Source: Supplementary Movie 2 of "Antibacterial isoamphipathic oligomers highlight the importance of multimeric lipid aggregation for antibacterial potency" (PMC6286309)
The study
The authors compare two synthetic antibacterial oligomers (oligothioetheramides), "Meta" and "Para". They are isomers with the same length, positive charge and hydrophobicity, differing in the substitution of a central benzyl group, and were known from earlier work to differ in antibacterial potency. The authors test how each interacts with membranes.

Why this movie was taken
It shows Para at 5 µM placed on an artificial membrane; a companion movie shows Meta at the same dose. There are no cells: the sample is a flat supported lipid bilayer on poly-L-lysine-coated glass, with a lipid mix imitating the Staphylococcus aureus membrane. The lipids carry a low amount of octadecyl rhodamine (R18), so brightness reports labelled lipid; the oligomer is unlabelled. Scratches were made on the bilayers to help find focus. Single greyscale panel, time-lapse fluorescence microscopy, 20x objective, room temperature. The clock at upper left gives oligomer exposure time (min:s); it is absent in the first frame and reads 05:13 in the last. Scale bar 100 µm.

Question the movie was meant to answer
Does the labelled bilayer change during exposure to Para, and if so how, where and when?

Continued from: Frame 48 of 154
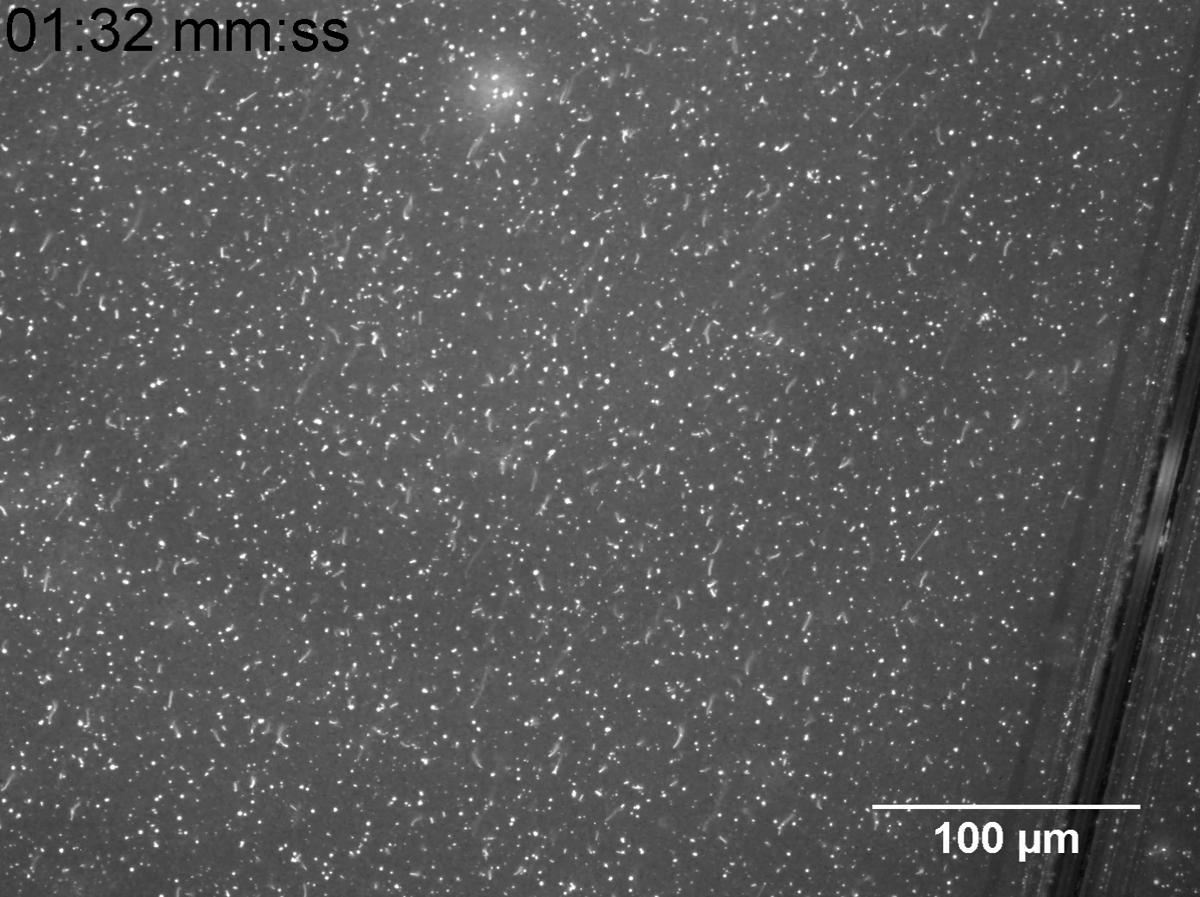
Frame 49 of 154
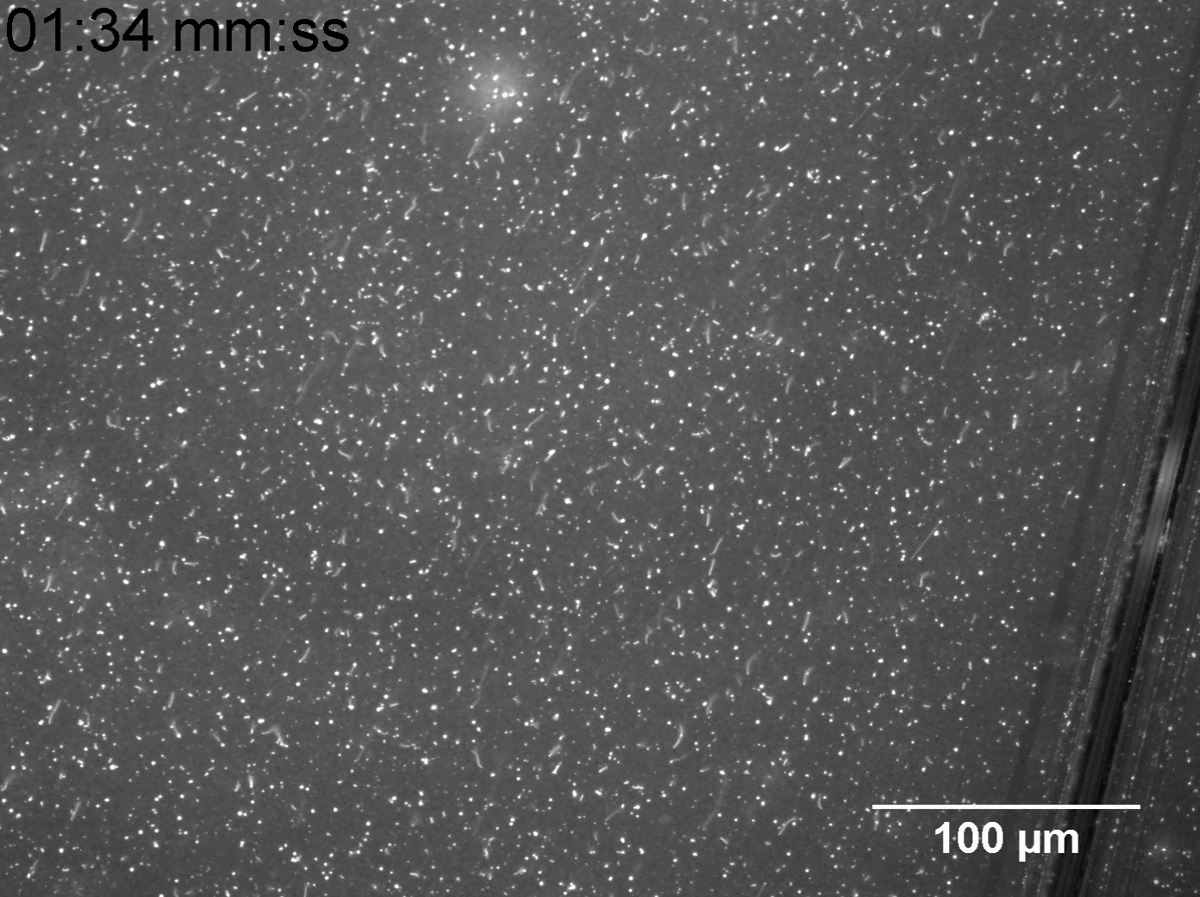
The conversion from tubules to compact structures makes no measurable headway in these two seconds, so it is a gradual process rather than a sudden collapse. The remaining tubules are still mobile: several change their bend without leaving their sites, and one just below the straight thread curls into a hook. They are therefore still flexible, tethered tubes, and Para has not stiffened them or glued them flat to the sheet. Curling like this could be a step toward rounding up, but it may be only thermal bending.

Most bright puncta hold their positions. Free submicrometre vesicles would probably drift a micrometre or more in this time, so these are more likely buds or coiled tubes still joined to the bilayer, or clumps stuck to it. The straight thread does not flex, which supports its being pinned at both ends. The sheet remains without resolved holes, and the fused lipid on the scratch strip and the bare tracks are unchanged.

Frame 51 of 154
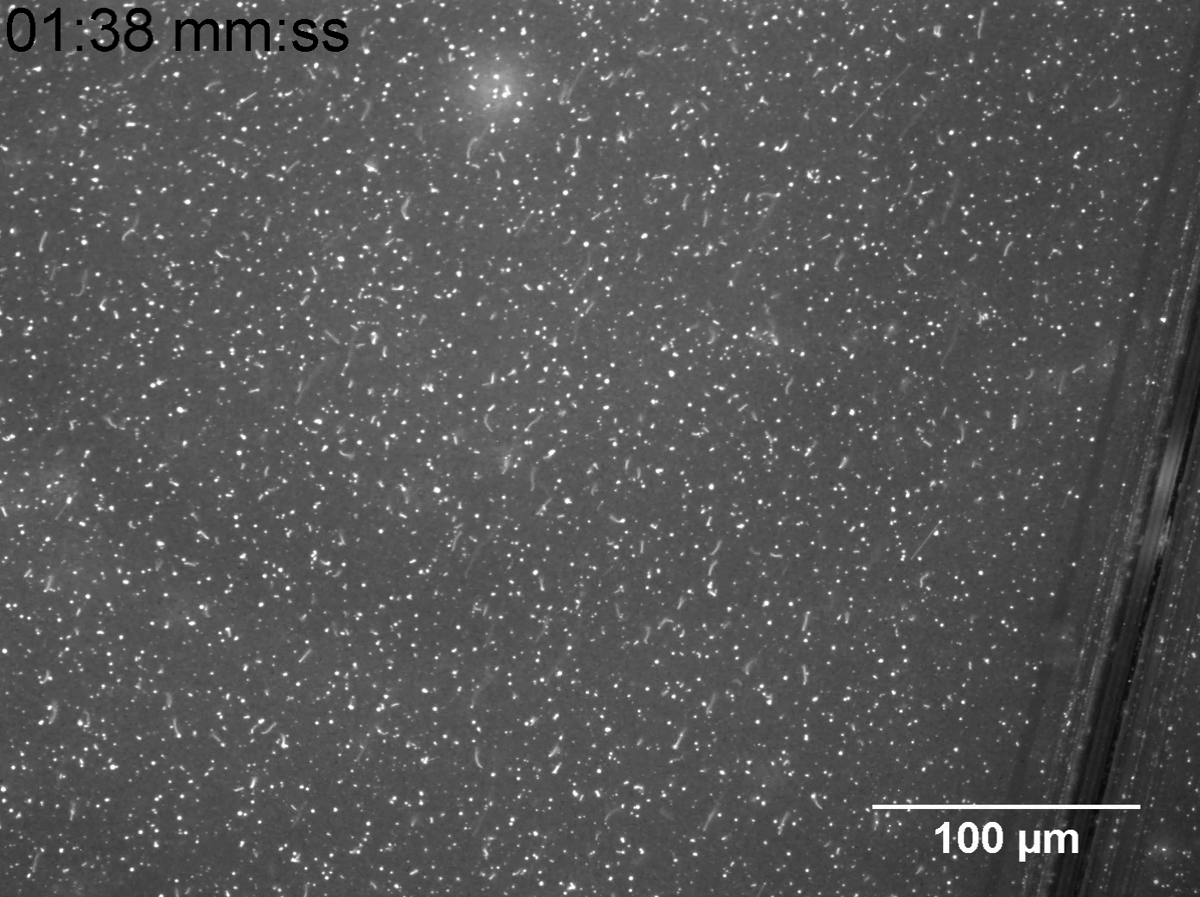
Para's slow conversion of tubules into compact structures makes no clear progress over these four seconds; the membrane mostly fluctuates in place. Individual tubules still flex at fixed sites. One beside the large lipid mass goes from nearly straight to bowed, and several others in the open sheet form arcs, while neighbouring puncta stay put. Such bending without loss of the tube is what thermal motion would produce in a soft lipid cylinder tethered at its base, so a curved shape alone does not mean a tubule is about to collapse.

The hook below the straight thread bears this out: it stays curled but has not rounded up into a punctum, which favours ordinary bending over a step toward compaction, at least so far. The straight thread again keeps its line, as expected if held at both ends. The sheet shows no resolved holes. At the scratch, the track nearest the main sheet keeps brightening, so fluid lipid is probably still advancing over the exposed glass, while the lipid mass and fused strip change little.

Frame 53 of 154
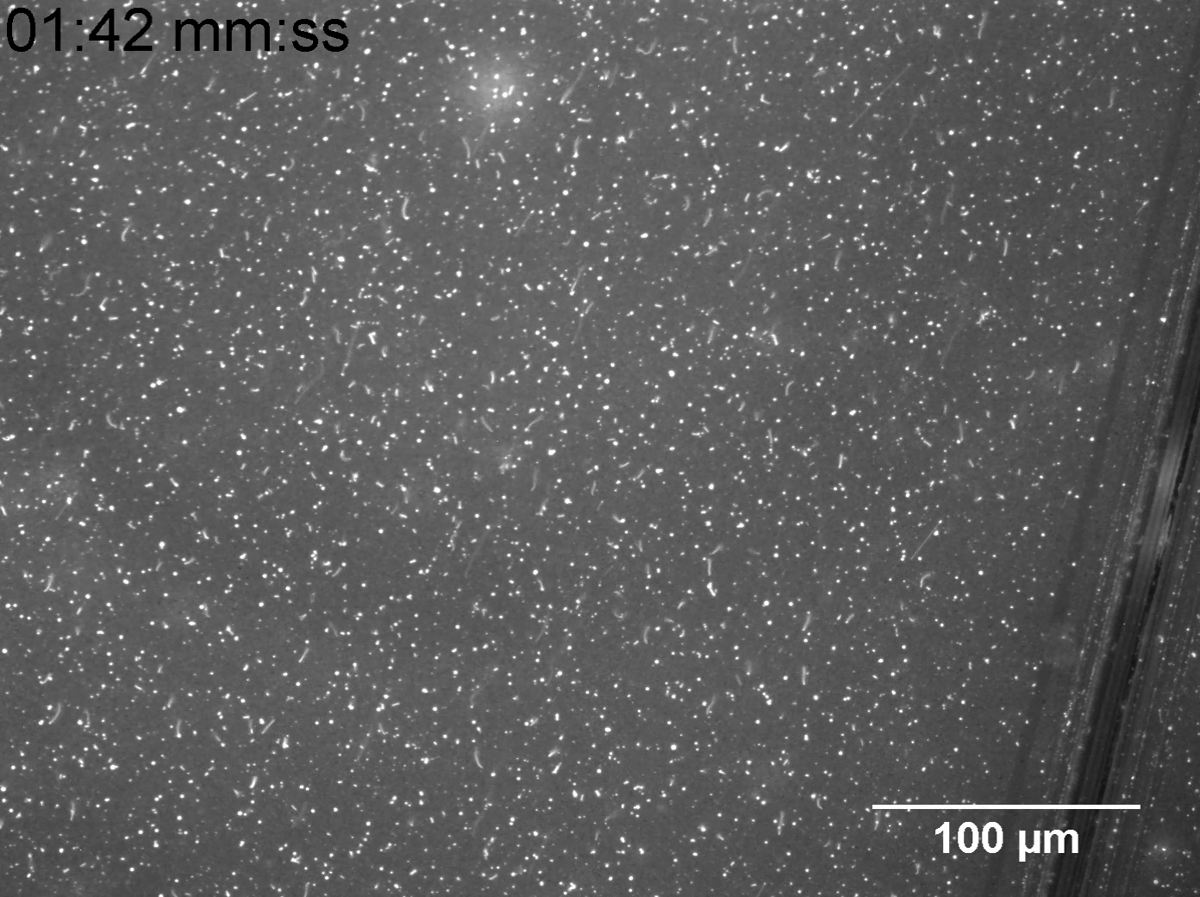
The open sheet stays in its slow phase over these four seconds, but at the scratch lipid is now covering the exposed glass quickly. The track beyond the fused strip, still nearly black in places, brightens markedly and keeps only a narrow, jagged dark core, while the track nearest the main sheet is already grey. The jagged outline is what an advancing membrane edge pinned at points along the glass would give.

Tubules keep fluctuating and coexist with compact puncta, with no net conversion beyond flicker. A few tubes in the open sheet straighten or look shorter while others bow. With most puncta fixed, this is better explained by flexing or tilting out of focus than by lipid returning to the sheet.

Beside a small lipid cluster between the straight thread and the large lipid mass, a faint, gently curved tubule more than 10 µm long becomes easier to follow. It probably swung closer to the focal plane rather than growing so quickly, and it shows that some long tubes have escaped compaction so far. The hook persists without rounding up, further weakening the idea that curling leads promptly to collapse. The sheet shows no clear holes.

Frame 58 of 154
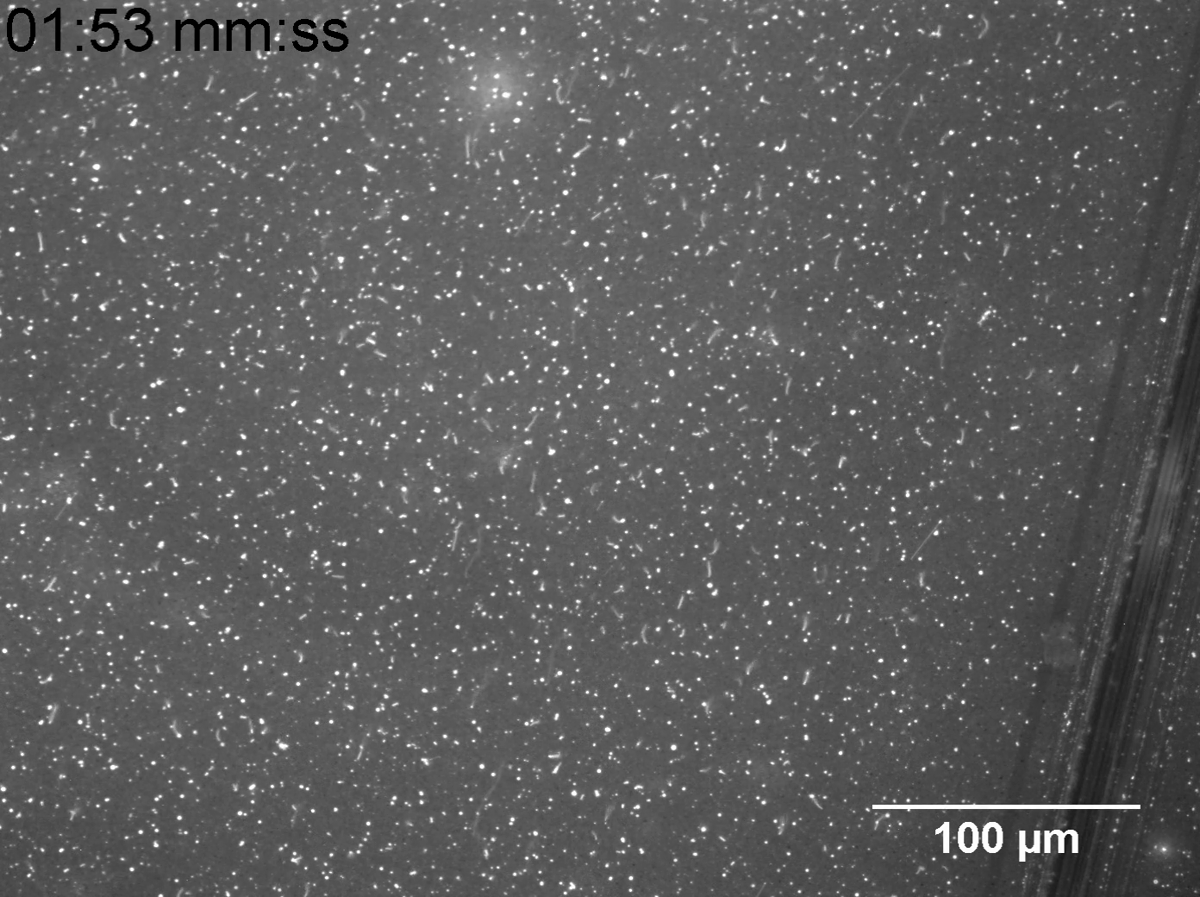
Para's main visible effect over these 11 seconds is at the scratch, where the last exposed glass is being covered. The jagged black core of the track beside the fused strip fills to grey and loses its ragged outline, mostly in the first four seconds. The track nearer the main sheet is already partly filled and now changes little, remaining darkest in its lower stretch, on the far side of the rounded patch from the fused strip. R18-labelled lipid is probably creeping onto the glass, perhaps because inserted Para expands the bilayer and its positive charge eases contact with the support. Across the faint parallel track, a hazy, rounded patch about 12 by 17 µm becomes clearer step by step. It could be lipid spreading into partly stripped membrane, or a large vesicle lying slightly above it.

In the open sheet, tubules look somewhat sparser and shorter among fixed puncta, consistent with slow compaction resuming, though flexing still confuses any count. The hook below the straight thread opens into a short rod, so its curl was reversible bending; the straight thread persists. No clear holes open in the main sheet.

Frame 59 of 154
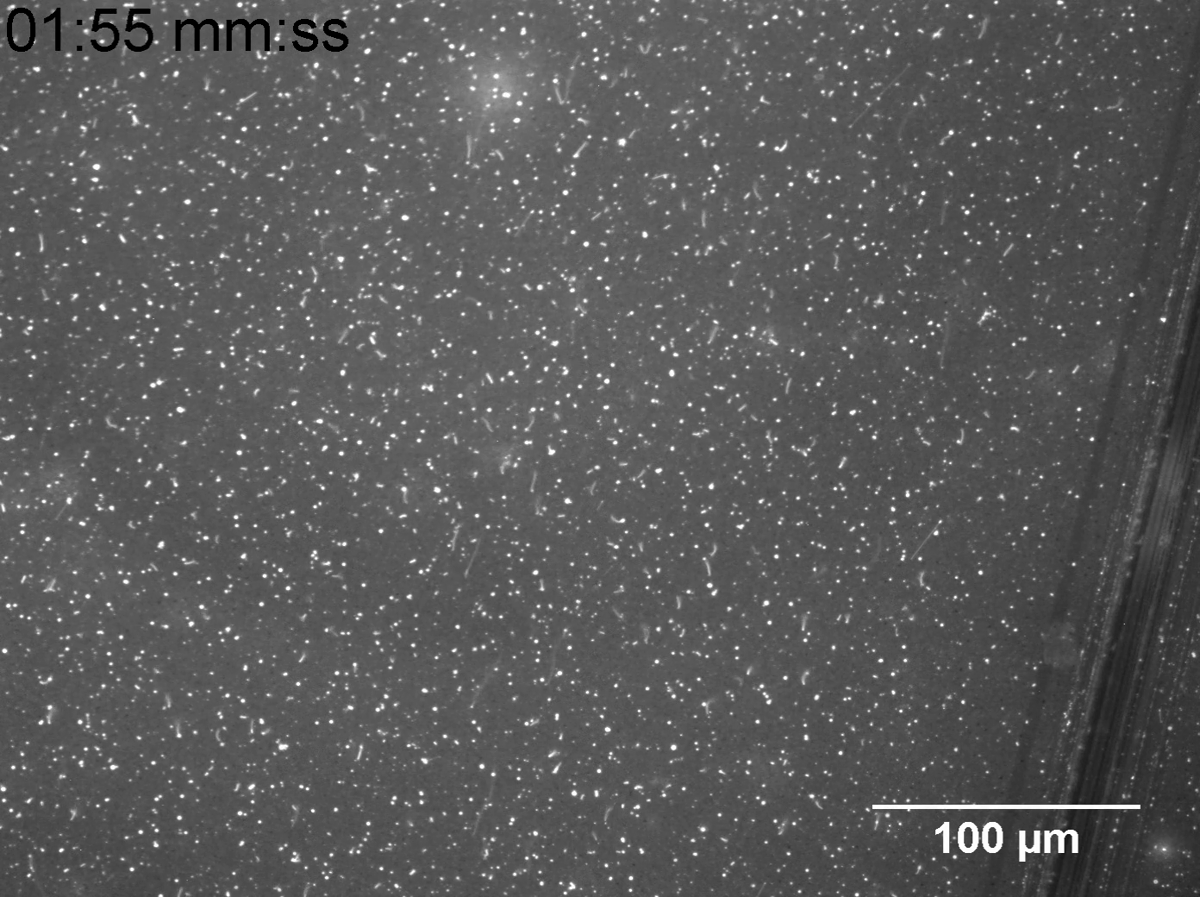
The membrane stays in its slow phase over these two seconds: tubules change shape, but no net growth or compaction is measurable. A faint, bowed tube in the open sheet on the scratch side straightens to over 10 µm while staying at its site, and several other faint, long tubes become easier to follow as others dim. Such reversals fit flexible tubes swinging through the focal plane, so part of the sparseness I noted at 01:53 was probably flexing rather than renewed compaction. The tubule below the straight thread bends again after opening into a rod, as expected of a soft, tethered lipid cylinder, while the straight thread holds its line.

Most puncta keep their positions, so they are probably still attached to the bilayer. At the scratch, the filled narrow track, the rounded patch and the broad dark track do not visibly change, so lipid spreading there has paused or is too slow to see. No clear hole opens in the sheet.

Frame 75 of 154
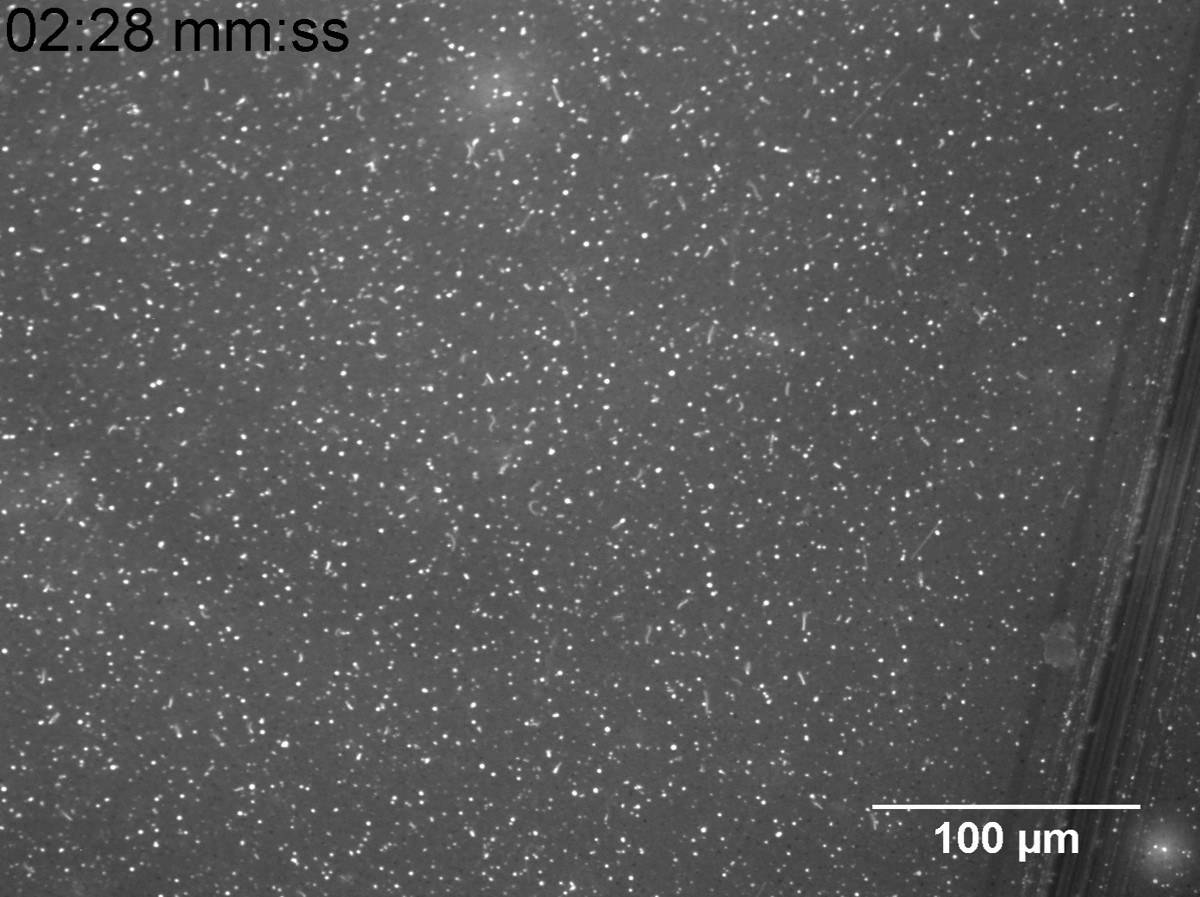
The membrane is resuming its slow compaction. Over 33 seconds the long, faint tubules become scarcer, leaving mostly fixed puncta and short rods, a net loss larger than the flexing seen between neighbouring frames. Para probably keeps redistributing between leaflets or clumping lipid, so thin tubes retract or round up, but the straight thread and the tubule below it survive.

Between the puncta, tiny dark specks become steadily deeper in the sheet, especially toward the scratch. They may be the first small holes or thinned spots, as lipid drawn into protrusions leaves too little to cover the glass, but they are near the resolution limit and need to persist or grow.

Beyond the scratch, a lipid particle with a faint halo flashes bright at about 02:03 and spreads outward over the next seconds, its halo widening as the centre fades after 02:20. It is probably fusing and releasing R18 into fluid membrane. On the scratch strip, the earlier fused patch fades along its length as its label disperses. The rounded patch grows brighter than the sheet around it and gains a clearer outline without obvious growth, so lipid is probably accumulating there. The grey tracks brighten only slightly further: the glass is largely, though not evenly, covered.

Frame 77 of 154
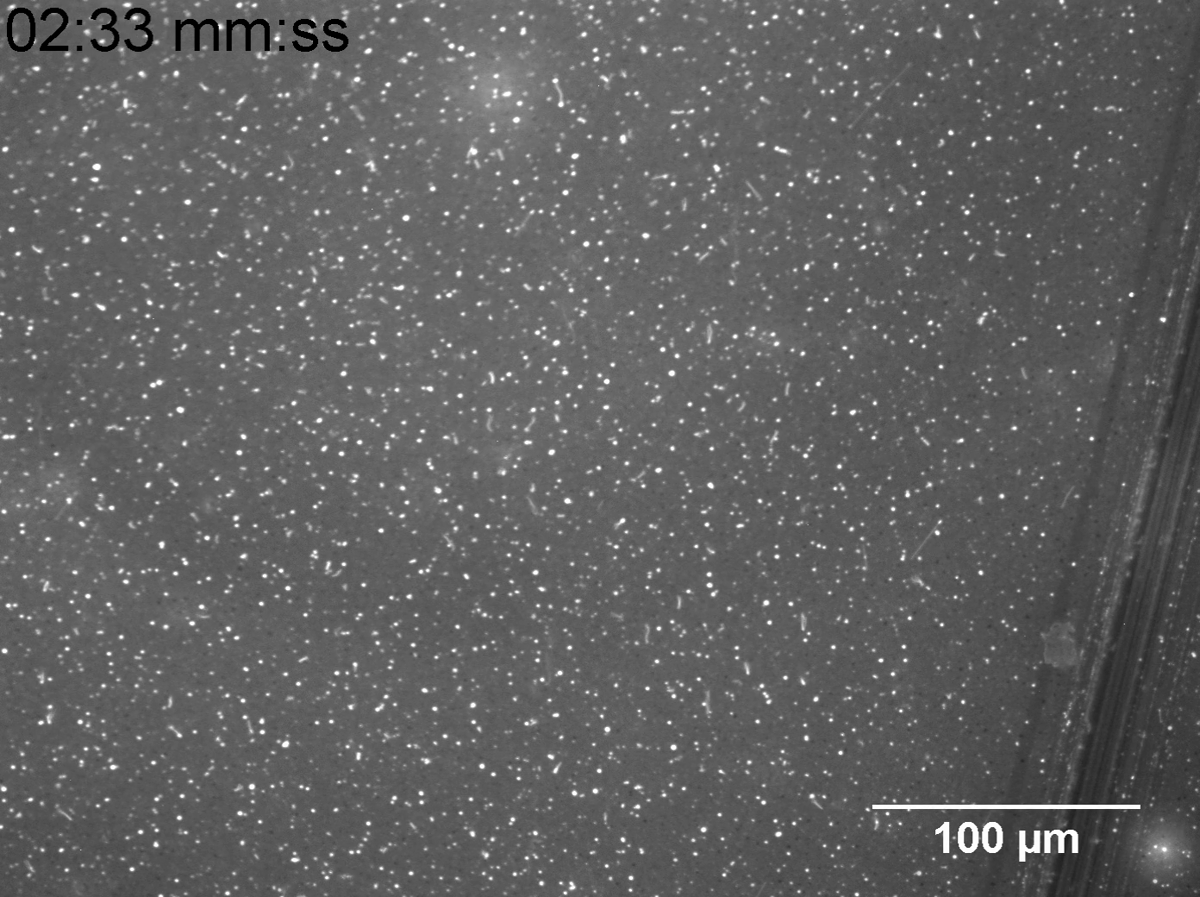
The membrane stays in its slow phase over these five seconds: the surviving tubules flex, but there is no net growth or compaction beyond flicker. The tubule below the straight thread swings from upright to slanted and then kinks, a hooked one in the open sheet partly straightens, and the straight thread does not move. A gently curved tubule beside the faint parallel track becomes clearer step by step. It was already faintly present, so it probably tilted into focus rather than being newly pulled out, and it shows that not all long tubes have collapsed.

The tiny dark specks persist among the puncta and look slightly more distinct, which makes camera noise less likely. They could be small holes or thinned spots left as Para gathers lipid into protrusions, but they do not measurably enlarge, so progressive membrane loss is not yet shown. The rounded patch keeps its size, the halo beyond the scratch changes little, and the partly filled scratch tracks do not brighten measurably, so lipid spreading there has nearly stopped.

